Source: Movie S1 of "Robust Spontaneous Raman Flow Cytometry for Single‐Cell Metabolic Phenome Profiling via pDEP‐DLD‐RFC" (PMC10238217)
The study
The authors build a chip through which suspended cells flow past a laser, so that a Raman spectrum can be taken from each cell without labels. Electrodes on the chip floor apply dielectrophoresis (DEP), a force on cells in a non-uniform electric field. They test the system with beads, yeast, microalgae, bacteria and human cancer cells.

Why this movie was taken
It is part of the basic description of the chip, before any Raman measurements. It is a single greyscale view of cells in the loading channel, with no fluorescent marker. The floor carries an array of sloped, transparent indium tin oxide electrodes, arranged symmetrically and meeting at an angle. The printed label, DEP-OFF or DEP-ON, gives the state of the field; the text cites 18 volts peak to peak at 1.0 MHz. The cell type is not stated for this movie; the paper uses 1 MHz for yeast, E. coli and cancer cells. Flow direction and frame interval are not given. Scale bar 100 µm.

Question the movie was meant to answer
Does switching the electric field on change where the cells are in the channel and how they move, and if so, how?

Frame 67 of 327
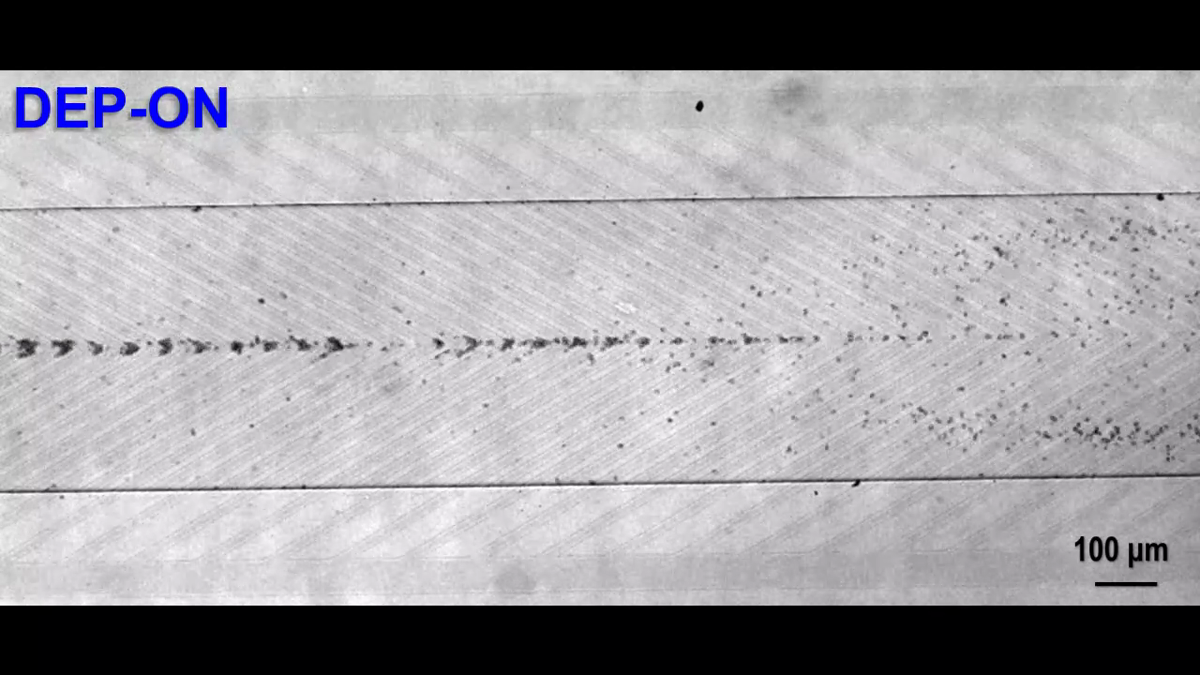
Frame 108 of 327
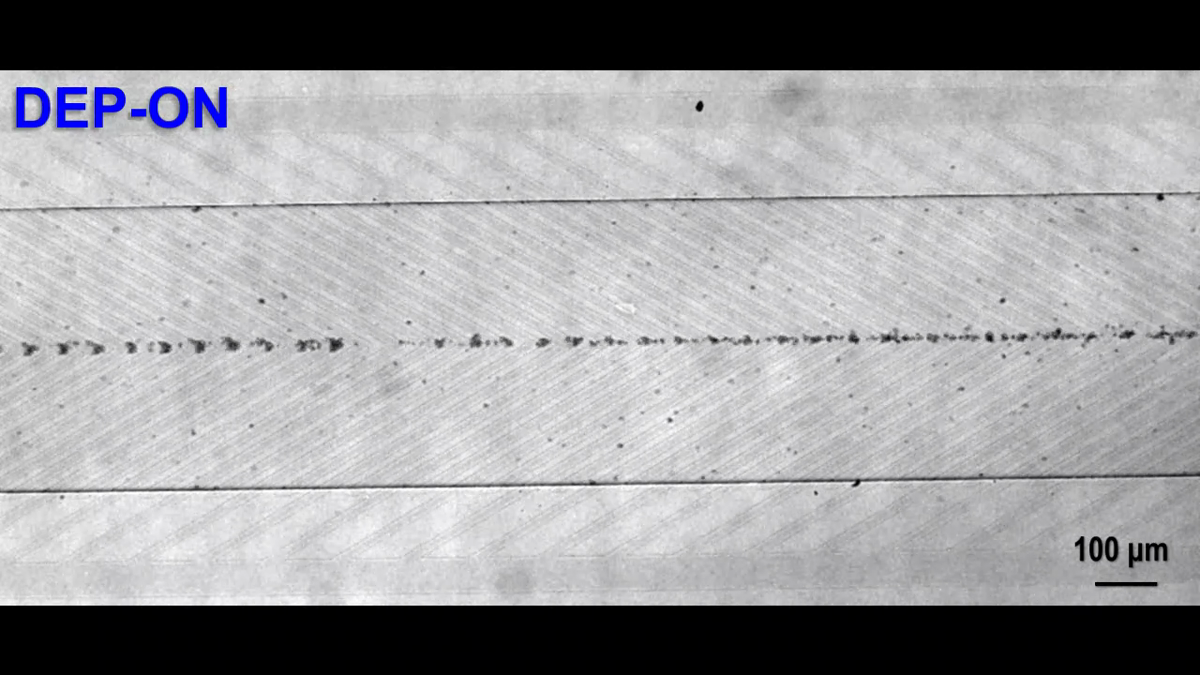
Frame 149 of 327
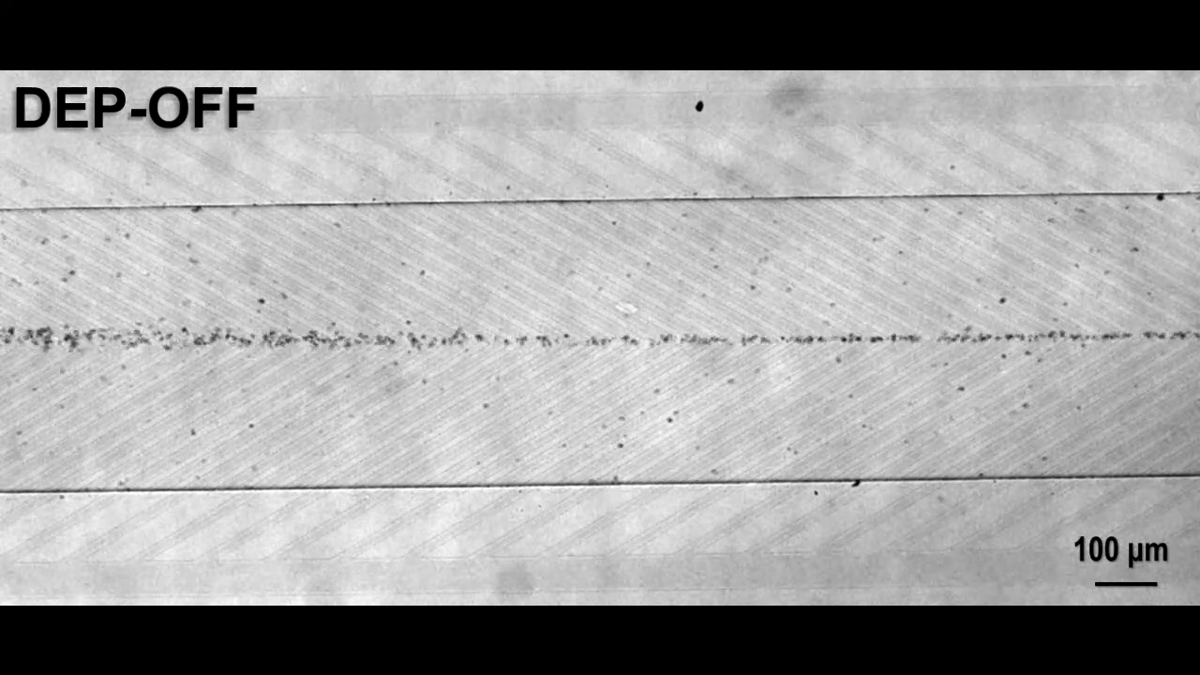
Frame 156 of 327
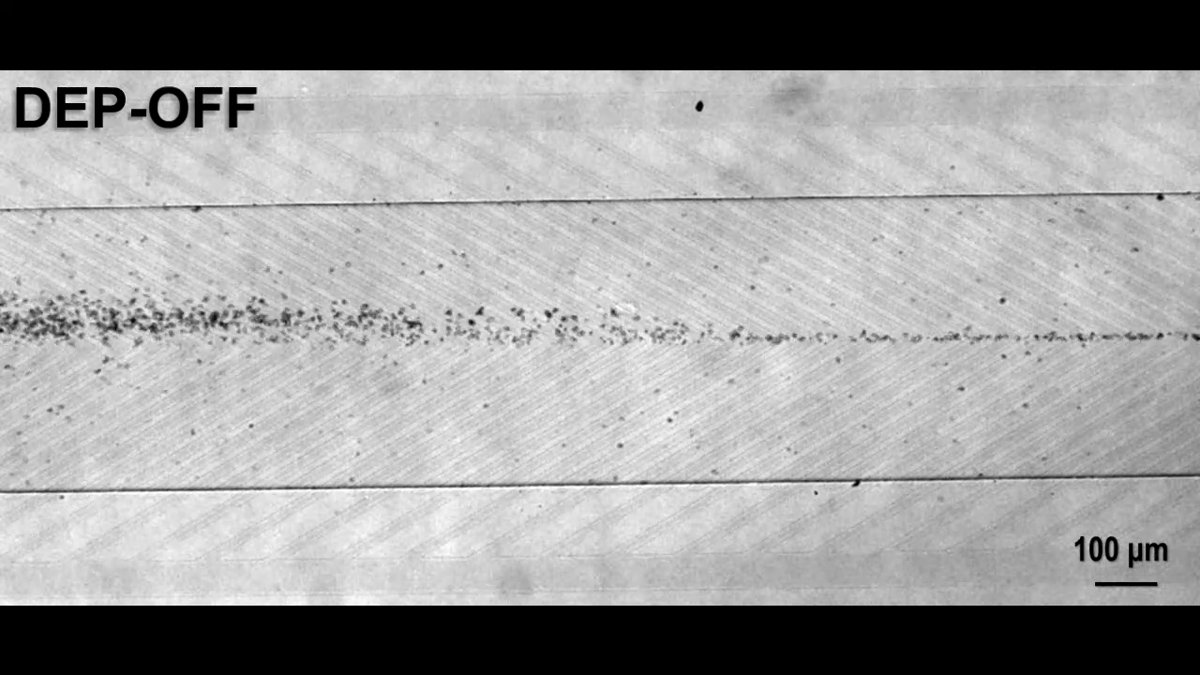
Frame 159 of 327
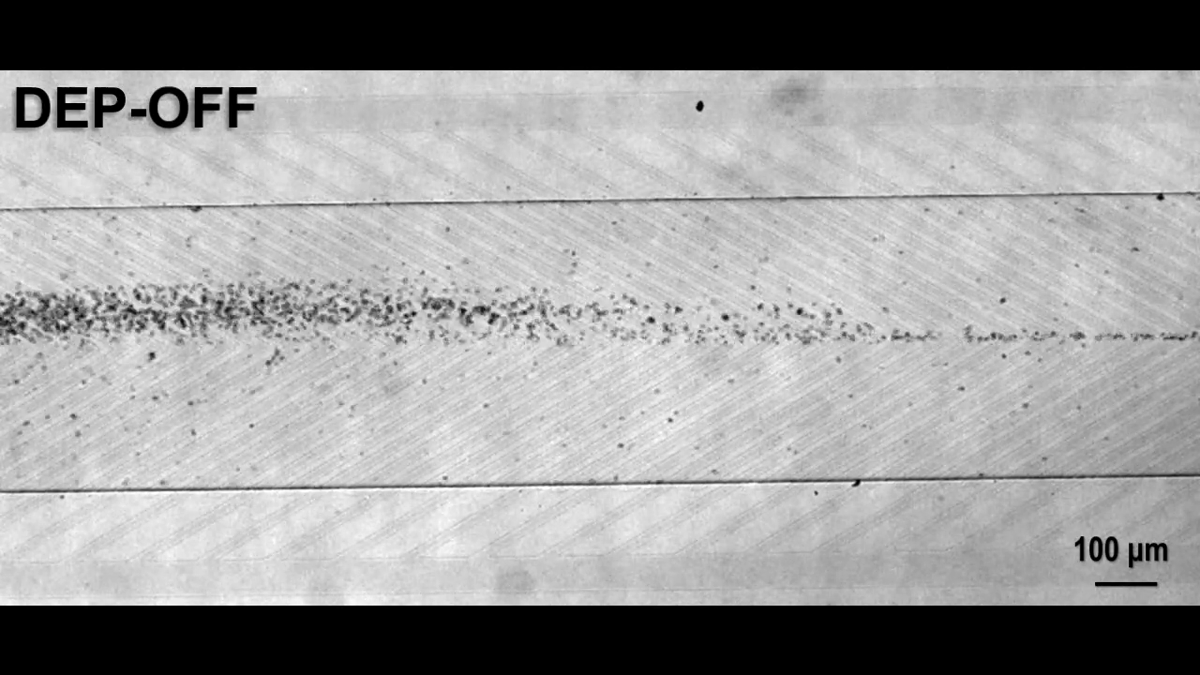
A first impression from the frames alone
The field appears to dam cells upstream and discharge them as a burst when switched off. During field-on, the walls do not refill and the upstream file thins. After release, a dense band enters (frames 149-165) with far more cells than the file held, then thins again (from 168). In the second field-on period, few new cells again enter near the walls. One inference joins these facts: electrodes upstream of the view, where the force already seems stronger, hold cells rather than only steer them, so delivery becomes store-and-release. For a flow cytometer this would make throughput uneven and bias which cells arrive first. Uneven loading or a pulse in the inlet remains possible.

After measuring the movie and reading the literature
Electrodes seem to hoard cells, then release them
In the one release filmed, a dense batch with about eight times the cell mass then in view entered soon after the field was switched off, probably because electrode tips upstream, which were not filmed, had been holding cells.

Three things cannot be tested here. The upstream electrodes were not filmed, only one release was filmed, and the inlet concentration is unknown. The cell balance also does not close.

With the field off, cells drift through the whole channel, many slowly along the walls. With it on, they slide along sloped electrodes to the midline and form a file. Is that file a moving queue or a store?

In view it behaves largely as a store. Late in field-on it is a row of clumps 34 px apart that persist for 30 frames (correlation 0.84, against 0.07 between successive field-off frames), with some cells hopping on. The upstream file thins in both field-on periods, 667 to 363 and 622 to 416. Delivery falls to 0.9-2.2 cells per frame, from 9-19 before. Slowed sliding alone should still deliver 5.5-7.3, if supply was steady. The empty walls prove little, because focusing upstream would empty them anyway.

The clumps dissolve at frames 142-143, six frames after the label changes. About twelve frames later a dense band enters from the left and mass in view rises 8.5-fold by frame 169, in one of one release. Opening the clumps in view adds at most about 30%, so most came from outside. Run back to the release frame, the front suggests a source some 650-950 px upstream (inference).

Evidence against: the batch, 2,900-7,000 cell equivalents, exceeds the field-on deficit of about 880-2,300. Swept-up floor and wall cells, missed suspended cells or an inlet slug must add to it. The band lies about 35 px off the file, unexplained. A direct flow-surge test was inconclusive: 4 of 6 windows kept 8-10 px per frame at one position, but readings failed farther down. Cells at about 75 px per frame before release do show that burst speeds of 57-68 need no extra flow. Fast-first arrival rests on few readings.

Movie S2 shows the mechanism at tips in its own view: cells park and step forward at each interruption. The paper designed this and describes relay release, but in the parts read does not mention storage or a batch. The nearest work opened, PMC6853802, calls trap-and-release a throughput limit and weakens chevron tips to avoid it.

The thinning and burst are seen; upstream holding is probable (about 75%); uneven throughput beyond this run and bias among cell types are untested. The deciding test is batch size against field-on time with upstream tips in view. This is an ordinary consequence of tip trapping, useful as a caution.

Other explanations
1. Slowed sliding without holding (10% as the main cause; likely adds). If cells were only slowed to 6-8 px/frame at field-off density, 5.5-7.3 cells/frame should still arrive; 0.9-2.2 do. Assumes steady supply.

2. Concentration slug or flow pulse from the inlet (12%). For: the balance does not close. Against a speed-up: cells at about 75 px/frame are already present in late field-on (forward links 7.06 per frame, backward 0.31; also), so burst speeds of 57-68 need none. The direct test, speed of downstream file cells at x 700-1000 during release, gave 8-10 px/frame in 4 of 6 windows (others 30 and 19, weak); x 900-1200 gave 7, 2, 2, 10, 2, 2. Inconclusive. A slug at unchanged flow is not excluded; coincidence with switch-off within about 12 frames argues against it.

3. Redistribution of cells in view (under 1%): cannot give 8.5x.

4. Splice or display artefact (1%): motion continuous, no repeats.

5. Unassigned, including a lateral flow that might explain the offset: 2%.

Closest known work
Nearest: PMC6853802 (opened). Chevron electrodes with positive DEP focus neural stem cells to the midline. It calls trap-and-release a known low-throughput mode and weakens the tips so cells leave. Same: geometry, force, holding at tips as a concern. Differs: passage is continuous; no stored batch in the passages read. Left as new here: one filmed instance of falling delivery followed by a batch in a chevron focuser.

PMC6468503 (opened): pulsed DEP under flow holds E. coli and yeast and measures release. Same: store and release under flow. Differs: not a focuser; release over many minutes.

PMC6700080 (opened): number trapped depends on field-on time. Differs: negative DEP, release by raising flow.

PMC10238217 (source, opened): single-cell tip trapping and relay release.

PMC12532083 (not opened, abstract): trap-and-release DEP sorting of stem cells.

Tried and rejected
Spot counting marked electrode stripes and missed clusters. A first mass measure had a large static background; replaced by a per-pixel background (a check crashed after saving, a check completed). Label detection failed in a check, worked in a check. The joint source-and-time fit was too loose. Fronts above the file at x<400 were confused by sideways drift. Correlation speeds failed in many dense windows. The flow-surge test on downstream cells was inconclusive. Floater links before frame 100 are unusable, backward links being as common as forward. The cell balance did not close. My first report overstated the downstream-speed and fast-first evidence; both are narrowed here.

